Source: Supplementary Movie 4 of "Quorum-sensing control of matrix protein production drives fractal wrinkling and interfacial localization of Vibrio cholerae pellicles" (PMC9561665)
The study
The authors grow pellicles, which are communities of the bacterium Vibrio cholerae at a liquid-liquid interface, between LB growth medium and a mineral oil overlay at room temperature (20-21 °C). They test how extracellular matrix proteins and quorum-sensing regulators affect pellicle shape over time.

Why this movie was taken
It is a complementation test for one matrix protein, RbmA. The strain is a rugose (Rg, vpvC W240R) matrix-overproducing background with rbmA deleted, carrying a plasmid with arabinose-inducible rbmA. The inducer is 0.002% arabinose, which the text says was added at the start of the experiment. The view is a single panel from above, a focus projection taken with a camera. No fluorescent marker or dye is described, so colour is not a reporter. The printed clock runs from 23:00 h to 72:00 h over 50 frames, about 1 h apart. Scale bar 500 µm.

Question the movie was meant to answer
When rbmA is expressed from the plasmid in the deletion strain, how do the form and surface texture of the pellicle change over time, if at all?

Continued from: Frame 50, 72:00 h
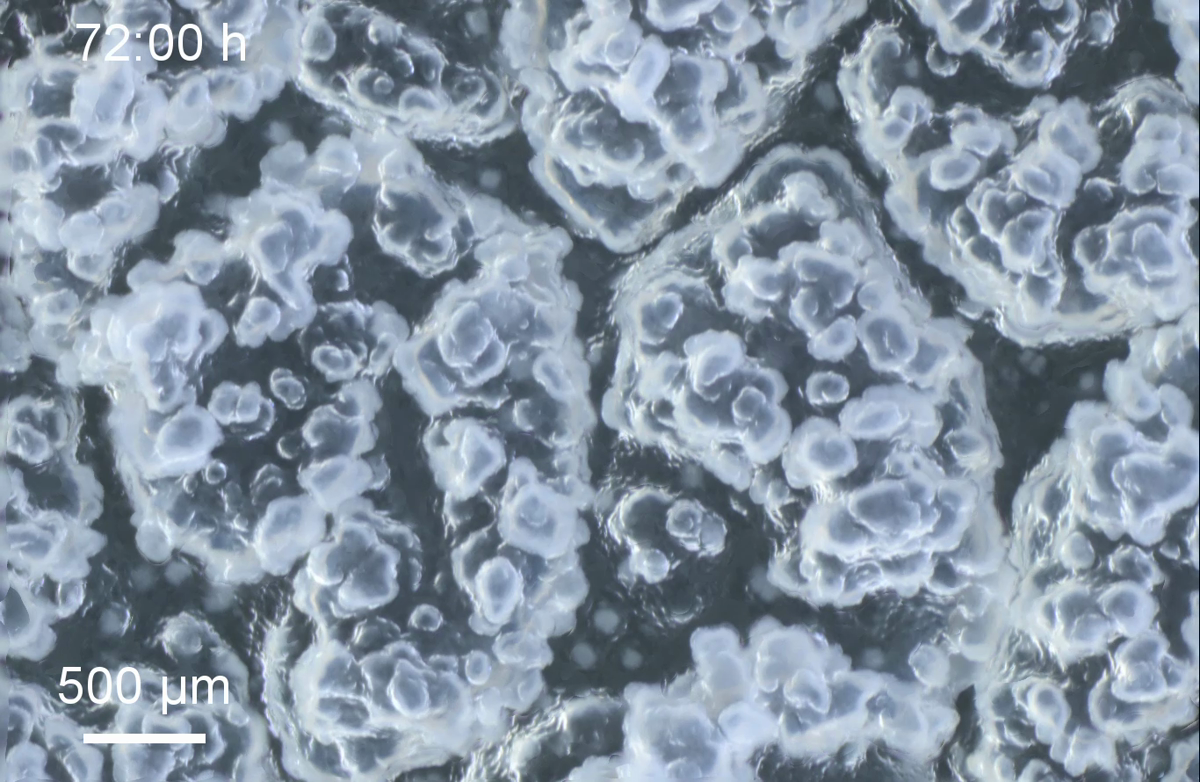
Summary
Vibrio cholerae cells build this pellicle by growing and secreting matrix at the LB-oil interface. In the rugose background, VPS and matrix proteins probably bind daughter cells together, here with RbmA supplied from the plasmid. From 23 to 37 h the bacteria lived in separate clusters that scattered more light but widened little, so they probably thickened. From about 39 to 47 h, new growth filled the gaps with a thin, smooth layer and left the clusters as embedded islands. The clusters moved apart over the same period, ever faster, probably because the film itself was expanding. From 48 h the film buckled, probably because its growth passed a compression threshold. Creases linked into bands by 51 h and outlined domains roughly 1.5-2.5 mm across by 53 h. The domains then spread, the largest gaining projected area at nearly 5% per hour until about 58 h and almost none after 66 h. Domes rose inside the domains, many at clusters (52-63 h), and broad domes split into lobes while smaller ones filled the floors (63-70 h). Little changed from 70 to 72 h. The film showed no visible tearing.

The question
With rbmA induced from the plasmid, the pellicle changes greatly. It goes from separate clusters (23 and 37 h) to a smooth film (about 44-47 h), a creased sheet (48-51 h), and finally raised domains crowded with domes upon domes (63 and 72 h), separated by flat lanes. Comparison with the deletion strain's companion movie shows what is specific. That strain also forms an untorn sheet that buckles, by about 53-54 h, but its folds are smooth and 1-2 mm or more apart, with no obvious field of large clusters, fine creases or domes, even at 124 h. The fine, cluster-based relief seen here resembles the published rugose parent (PMC8157956). Together these support complementation: RbmA probably sets the fine texture, whereas continuity and buckling can arise without it. The support is not complete, because the companion movie lacks the plasmid and arabinose and was filmed at lower magnification, and RbmA itself is not seen.

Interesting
1. Clusters inside domains often become domes, whereas lane clusters stay flat to 72 h. Early colonies may seed secondary buckling, but only under compression. In the parent, microcolony edges pin ridges (PMC8157956). I am fairly sure of the pattern and unsure of the cause. Vary inoculum density in strains with and without RbmA, and map height with confocal or profilometry.

2. Domains spread until about 63-66 h and then stop, while relief continues at ever smaller scales. Neighbours may block further spreading, so that growth must fold each attached patch again. I am moderately confident. Measure wavelength, thickness and stiffness over time, and cut the film to see whether stress relaxes or spreading resumes.

3. Creases spread across the field within about two hours after a long smooth phase. This could be a mechanical threshold, or RbmA and matrix slowly reaching sufficient levels. The onset is clear, but its cause is a guess. That the deletion strain also buckles abruptly favours mechanics. Vary arabinose dose and addition time while imaging tagged RbmA, and check plasmid retention, since uneven expression might also contribute to the flat lanes.

